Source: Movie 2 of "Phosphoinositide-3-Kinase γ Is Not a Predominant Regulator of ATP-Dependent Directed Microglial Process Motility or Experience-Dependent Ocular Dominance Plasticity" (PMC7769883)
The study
The authors ask whether PI3Kγ, a lipid kinase that can be activated by Gi-coupled receptors, works downstream of the ATP/ADP receptor P2Y12 in mouse microglia. They use knock-out (KO) mice and inhibitors, and film microglia in brain slices and in living mice.

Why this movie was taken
It belongs to the description of microglia under baseline conditions, with no injury or added ATP. Microglia express EGFP (green) from one Cx3cr1 allele; brightness marks the cells and is not an activity signal. Layer 2/3 of visual cortex was filmed in anaesthetised mice by two-photon microscopy through a chronic cranial window. Genotypes are control (Cx3cr1-EGFP/+), P2Y12 KO and PI3Kγ KO, the KOs also carrying Cx3cr1-EGFP/+. The first frame is labelled Control and the last PI3Kg KO, so the genotypes seem to play one after another, each presumably restarting the clock. By the methods, images are projections through about 10 µm of tissue. One time point per 2 min; printed clock 00:00 to 30:00 (min). Scale bar 20 µm.

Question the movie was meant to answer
How do microglia and their processes behave over time in undisturbed cortex, and is this the same or different across the three genotypes?

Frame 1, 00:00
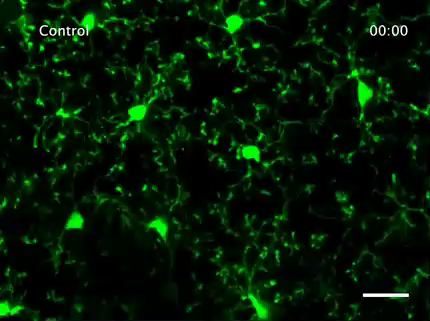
These are microglia, the resident immune cells of the brain, in layer 2/3 of a living control mouse. Each normally holds its soma in place while actin-driven processes extend and retract over minutes, sampling synapses, neuronal cell bodies and vessels within its own territory. P2Y12 senses ATP and ADP through Gi; in other work it is needed to send processes rapidly toward an ATP source or injury, whereas blocking it in brain slices left surveillance unchanged (PMC5783715). PI3Kγ, which Gβγ can activate, is a candidate next step. With no injury or added nucleotide, the comparison asks whether baseline surveillance needs either protein. Anaesthesia matters here, and its effect depends on the agent and preparation: isoflurane increased process length and tip speed in living mice (PMC10746140), but volatile anaesthetics reduced surveillance in slices (PMC5783715).

The control cells look ramified and homeostatic. Their compact somata, roughly 7–10 µm across, mostly lie some 37–57 µm from the nearest neighbour, consistent with tiling, and thin branched processes fill much of the neuropil between them. Many fragments look detached, probably because their parent branches leave the roughly 10 µm slab. Dark gaps are probably neuronal cell bodies, vessels or space served by cells outside the slab. No processes converge on a common point and no somata cluster, so nothing suggests a local injury response. Motility cannot be judged from one frame.

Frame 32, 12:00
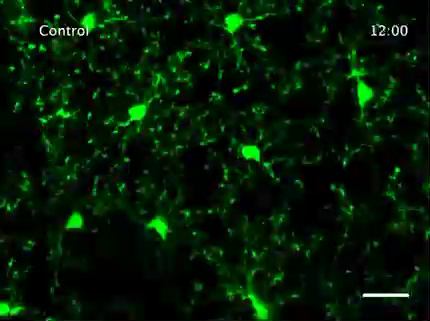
The control microglia keep their cell bodies anchored while remodelling their finer branches, as expected of surveillance. Over 12 minutes every soma stays in place and compact, and the thick primary branches largely persist, such as the one rising from the cell left of centre. Up to 08:00 the changes are local and uncoordinated. The clearest is at the end of that cell's lower side branch, nearly 20 µm from its soma toward a smaller neighbour, where a string of beads becomes a thin, curved tip by 06:00, while much of the surrounding arbor remains recognisable. Probably actin assembly and disassembly at the tips moves the sampling sites around, with the sturdier trunks, likely microtubule-supported, as a scaffold.

The apparent thinning of arbors at 08:00 should not be read as retraction: fine branches break up across the whole field while the clock still reads 08:00, and somata are unchanged. By 10:00 the curved tip is no longer resolved, so its fate is unknown. Processes show no shared direction, so nothing suggests a focal injury signal. This gives a qualitative baseline for the knock-outs, but not a reliable motility rate.

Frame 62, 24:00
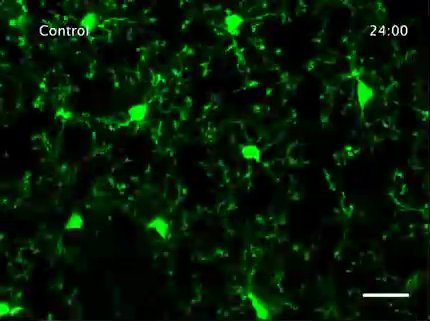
The control microglia continue to survey, with one cell growing toward its neighbour as that neighbour first builds and then loses an arm. The smaller neighbour of the cell left of centre extends an arm along the rim of a dark round gap, probably a neuronal cell body. Broken into beads at 12:00, it is a continuous process about 20 µm long at 16:00–18:00, and its outer half breaks up again by 22:00. Meanwhile the cell's own side branch lengthens toward the neighbour from about 9 µm to 17 µm from the soma centre between 12:00 and 18:00, partly by joining pieces already there, and gains fine side twigs. A gap remains until 20:00. It then fills in faintly at 22:00, and by 24:00 a dim continuous line begins to join branch and neighbour.

Extension, pausing and loss therefore coexist within and between arbors, as expected if local actin dynamics set each tip independently. The advance of roughly 1 µm per minute resembles the tip speed of about 1.4 µm per minute reported in other mice (PMC10746140). The cell's downward branch disappears at 18:00, at the moment detail falls across the whole field, so its retraction is not secure. The direction toward the neighbour could reflect a local cue or chance, and overlap in the slab could mimic contact. No other cells send processes to this spot, so an injury response remains unlikely.

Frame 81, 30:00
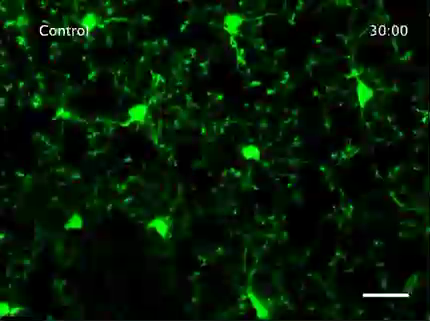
The control microglia complete 30 minutes of surveillance with their somata still anchored and compact, and the cell left of centre has bridged the space to its smaller neighbour. By 26:00 its side branch and the neighbour's short arm form a continuous process across the roughly 30 µm between the two bodies, clearly brighter than at 24:00. The link still shows at 30:00, although detail has fallen. The tips may have met, which in other work often precedes withdrawal between microglia, or they may only overlap in depth; no withdrawal is seen here. The branch itself has now lasted about 12 minutes, so some sampling sites outlast the turnover of fine tips, perhaps because adhesion or microtubules stabilise them.

Below the same soma, a row of process pieces present at 26:00 looks like a more continuous branch, roughly 10 µm long, at 28:00 and 30:00. Fine branches blur across the whole field while the clock reads 28:00, and the pieces merge at that same moment, so this is not secure evidence of regrowth.

No shared process direction or soma migration develops, supporting undisturbed surveillance. The knock-outs should be compared with this combination of fixed somata, lasting main branches and independently changing tips.

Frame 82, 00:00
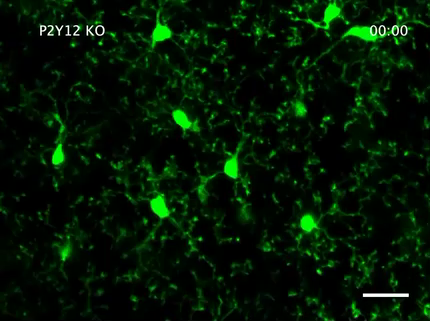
The microglia are now those of a P2Y12 knock-out mouse in a different piece of cortex, so nothing here is a transition from the control cells. Without the receptor, they still hold a ramified, homeostatic-looking form: compact somata, about 7–10 µm across, send out tapering primary branches that divide into fine twigs through the neuropil, as in the cell near the centre. About eight bright somata occupy the field, much as in the control, mostly 30–50 µm apart. P2Y12 therefore does not seem essential for building a branched arbor or roughly normal spacing, though a small deficit could be missed by eye: in other work its loss reduced ramification modestly in mouse visual cortex (PMC4786684). Adhesion, other receptors and tonic potassium currents through THIK-1, which do not need P2Y12 (PMC5783715), may support the arbor.

One close pair, about 15 µm apart and including an elongated cell, may lie at different depths or beside a vessel; it is not evidence of clustering. The arbors look fuller than at the control's end, but that frame was badly blocky, so this is no sign of increased branching. Motility must await later frames.

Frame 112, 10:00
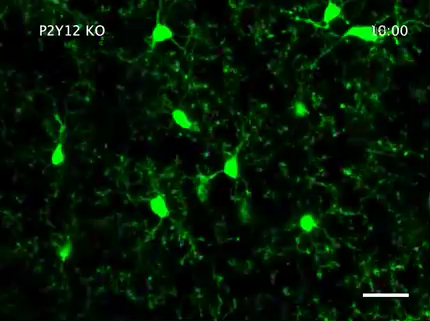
The P2Y12-null microglia keep surveying much as the control cells did, remodelling fine branches around anchored somata. Over 10 minutes no cell body moves or rounds up, and sturdy trunks persist, including the central cell's upward and sideways arms.

One arbor gains and another loses. The clump of twigs at the end of the central cell's sideways arm fills out steadily, its bright area growing by about a third, from roughly 40 to 54 µm². The uppermost left-hand cell already has a thin forked arm on its lower left side at 00:00. Between 08:00 and 10:00 the downward prong of that fork, several micrometres long, fades while the other prong remains as a hook. Detail is steady across that step, which favours retraction or a branch leaving the slab. Local actin turnover probably continues without P2Y12, with other cues or intrinsic dynamics driving it.

The cell below and left of centre also loses roughly 10 µm of visible length from the downward branch facing away from the central cell. That happens at 06:00, when fine twigs degrade into blocks across the field, so it is less secure. No processes converge on one site. Baseline motility does not seem to require P2Y12, though a modest change in rate could be missed.

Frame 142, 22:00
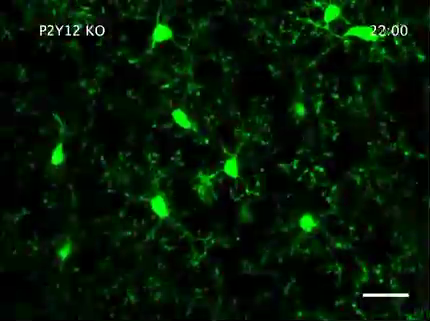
The P2Y12-null microglia continue surveillance, with the central cell adding fine endings around a fixed soma. The clump at the end of its sideways arm spreads into a frayed tuft, its bright area rising from about 54 µm² at 10:00 to 64 at 16:00 and 71–74 at 18:00–20:00, then roughly holding. This continues the slow growth of the first 10 minutes rather than starting anew. On the cell's lower side, two thin arms and a bright tip about 10 µm from the soma have been present since early in the series. By 18:00 that tip carries a new short twig, roughly 5 µm long, pointing sideways, and by 22:00 the twig joins a piece above it as an open cup. Actin-driven tip branching therefore probably continues without this receptor, perhaps guided by other local cues.

The abrupt loss of twigs at 14:00 affects every arbor as the image degrades, so it is not coordinated retraction; the lower right cell's missing branches cannot be counted as lost, and the central cell's two thin lower arms, hidden then, return by 22:00. A slight depth shift could also expose new twigs, but the tuft's growth over many time points favours real elaboration. Other cells send nothing toward it, and no soma moves, so this looks like baseline remodelling rather than an injury response.

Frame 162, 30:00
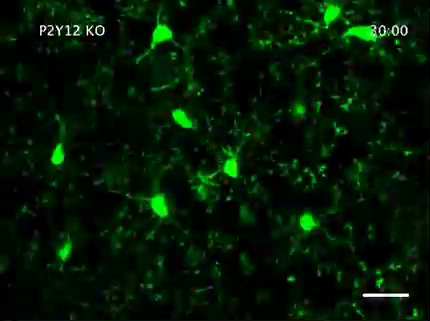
The P2Y12-null microglia finish 30 minutes still redistributing fine branches around anchored, compact somata, so the receptor does not appear necessary for baseline surveillance. The clearest gain is on the central cell, where a single small hook above the soma becomes a tuft of short twigs, a few micrometres long, between 24:00 and 28:00. The cell below and left of centre gains a thin curved branch from its upper arm toward the central cell at 26:00–28:00, fainter by 30:00. Local actin assembly probably continues without P2Y12.

The uppermost left-hand cell shows the opposite. At 24:00 the hooked outer part of its long lower arm disappears, and by 26:00 a shorter, thicker arm of about 9 µm remains, as expected if the arm partly retracts and thickens. The process nearly 20 µm long that points away from the central cell follows an arm this cell has had since 00:00, so its clearer outline by 26:00 is probably refilling.

During 24:00 fine twigs blur across the whole field, so the disappearance of the central cell's lower twigs and its neighbour's forked branch is not secure retraction. No shared process direction suggests an injury response. As in the control, trunks last while tips vary. Other work likewise found unchanged basal motility in P2Y12 knock-outs (PMC4786684), but this single field could miss a modest rate difference.

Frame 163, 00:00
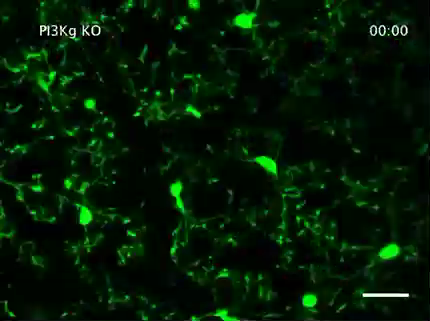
The microglia are now those of a PI3Kγ knock-out mouse in another piece of cortex, so the differences from the last frame are not changes in the same cells. Without this kinase, they still build a ramified, homeostatic-looking arbor. Roughly six compact somata, about 6–9 µm across, lie mostly some 40 µm apart or more. The cell left of centre sends out a thick trunk that tapers and splits into slender branches reaching about 30 µm from its soma, while its left neighbour carries fine twigs on several sides. PI3Kγ, like P2Y12, therefore seems dispensable for branching and spacing, perhaps because other PI3K isoforms supply enough PIP3 for the actin and adhesion machinery.

The many short pieces without a soma probably belong to cells centred outside the slab. Arbors look fuller than at the end of the P2Y12 series, but that frame was degraded. No processes converge on one site. Whether the tips move normally must await later frames.

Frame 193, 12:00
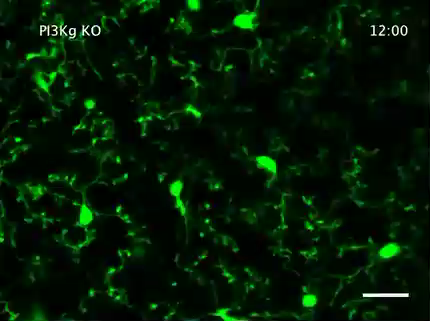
The PI3Kγ-null microglia remodel their fine branches around anchored somata, so baseline surveillance does not appear to need this kinase. Over 12 minutes no cell body moves or rounds up.

The cell left of centre provides the clearest event, a progressive retraction. Of the two slender branches below its trunk, the one on its left neighbour's side shortens at every time point, its bright end drawing back toward the trunk by about 13 µm between 00:00 and 08:00, or some 1.6 µm per minute. Only a stub is left at 10:00 and none at 12:00, while the straighter sister persists. Because the tip withdraws step by step with steady image detail, disassembly of this branch is more likely than a drift out of the slab. Its left neighbour meanwhile shows a clearer fork above its soma by 06:00, which then holds, with a long arm running from that trunk toward a patch of twigs farther up. Local actin turnover probably continues, perhaps with other PI3K isoforms supplying PIP3.

That neighbour's looped lower processes and the straighter arm in the other tuft above the two cells are less secure, because twigs sharpen across the whole field at 12:00. No processes converge on one site, arguing against an injury response. A modest rate difference from control could be missed.

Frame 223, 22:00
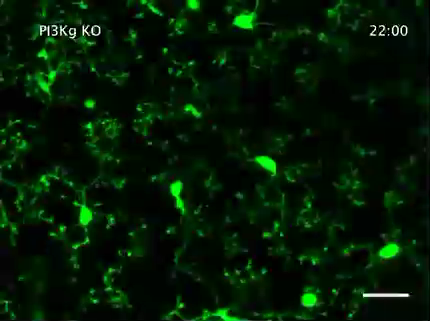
The PI3Kγ-null microglia keep rearranging fine branches around fixed, compact somata, further evidence that baseline surveillance can run without this kinase. The left neighbour shows gain and loss together. Above its soma, separate beaded pieces join a clump farther out, forming a continuous arch by 16:00–18:00 that remains at 22:00. Below its soma, fine processes close into a ring around a small dark gap by 14:00; the side facing away from the cell left of centre opens again by 18:00, leaving the other half by 20:00–22:00. Detail is steady while the ring opens, so this is probably real withdrawal. Local actin assembly and disassembly probably drive both.

Meanwhile the straight process of the cell left of centre comes to continue into a curved end by 16:00, adding roughly 7 µm of visible length. A fragment already lay there at 12:00, so the process may have grown to meet it or simply refilled a thin stretch. Part of this process still shows at 22:00.

At 20:00 fine twigs fade in every arbor together while somata stay sharp, so this is image degradation, not coordinated retraction. The left neighbour's missing side arm is therefore uncertain. No processes converge as in an injury response.

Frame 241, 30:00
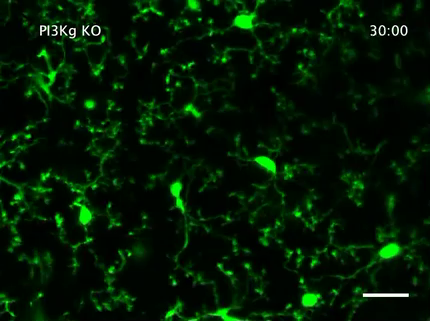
The PI3Kγ-null microglia complete 30 minutes of surveillance with compact, anchored somata and extensive branched arbors. Their apparent burst of branching at 28:00–30:00 is not growth: twigs sharpen in every arbor at once, first while the clock still reads 28:00 and again at 30:00, so most were there but obscured.

The sharper detail tests earlier readings. The left neighbour's arch persists, and the long arm from its trunk to the patch of twigs farther up, visible early in this series, again stands out, so that patch probably belongs to this cell. Its lower loop, open at 22:00, becomes continuous again by 26:00, before the sharpening, now joining the side arm farther out; this suggests modest growth or refilling. The cell left of centre keeps its long, curved-ended process, and side branches seen at 00:00 reappear beside its trunk, so they had probably persisted. The branch lost earlier is still absent at 30:00, strengthening the case for retraction.

All three genotypes thus show fixed somata, lasting trunks and independently changing tips, with no injury-like convergence. Baseline surveillance seems to need neither P2Y12 nor PI3Kγ, but one degraded field each cannot exclude modest rate differences, and injury responses are not tested here.

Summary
Cortical microglia survey their surroundings by holding the soma still while processes extend, pause and retract, probably through local actin turnover at the tips around sturdier trunks. Three fields were filmed in turn, each for 30 minutes.

In the control, one cell's side branch grew roughly 8 µm toward a smaller neighbour between 12:00 and 18:00. The neighbour meanwhile completed a 20 µm arm and partly lost it by 22:00, and by 26:00 a continuous process linked the two cells to the end.

P2Y12-null cells were also ramified. The central cell's sideways tuft nearly doubled in bright area between 00:00 and 20:00, and new twigs rose above its soma at 24:00–28:00. The uppermost left-hand cell shortened a long arm at 24:00.

In the PI3Kγ-null field, the cell left of centre retracted a branch at about 1.6 µm per minute from 00:00 to 08:00, and it was gone by 12:00. Its left neighbour completed an arch by 16:00–18:00 while a loop below its soma closed, opened and closed again.

Somata moved less than 1 µm throughout, and no processes converged as in an injury response. Field-wide loss or return of twigs, often under one clock reading, reflects changing image detail.

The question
The movie answers partly. In all three genotypes, microglia kept fixed somata and lasting trunks while individual tips changed independently. Control 12:00–26:00, P2Y12 KO 00:00–28:00 and PI3Kγ KO 00:00–18:00 show this best. Neither protein therefore appears necessary for a ramified form or for baseline process movement. For P2Y12 this agrees with other work, which found unchanged basal motility but modestly reduced ramification (PMC4786684).

Equal motility is not established. Apart from jumps in image detail, consecutive time points match less closely in the PI3Kγ field (twig-pattern correlation 0.74–0.83) than in the control (0.81–0.92) or P2Y12 field (0.77–0.91). More turnover, focus changes or image quality could explain this. All three genotypes in the same study's injury movie also give low values, so it cannot be assigned to genotype. There is one field each, and branches can leave the thin slab. Anaesthesia limits the conclusion to that state, and injury responses were not tested.

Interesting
1. Some new branches last. The control side branch and the PI3Kγ-null arch held for at least 10 minutes, so cells may stabilise chosen sampling sites. Confidence is moderate for persistence, low for cause. Test: label synapses, neuronal somata or microtubules and compare branch lifetime with contact.

2. The control branch closes the gap to its smaller neighbour and stays joined for at least 4 minutes, after the neighbour's own arm has broken up. This could be contact between microglia at a territory border, overlap at different depths, or growth toward a branch of a cell outside the slab. Confidence is moderate for closure in projection, low for contact. Test: two-colour sparse labelling with deeper, finer stacks, then ablation of one neighbour.

3. The P2Y12-null field has a close pair of somata, one elongated. They could be vessel-associated, recently divided or another Cx3cr1-expressing macrophage, or simply separated in depth. Confidence is very low from one pair. Test: label vessels, add CD206 and Tmem119 staining and EdU, and measure three-dimensional spacing across animals of each genotype.

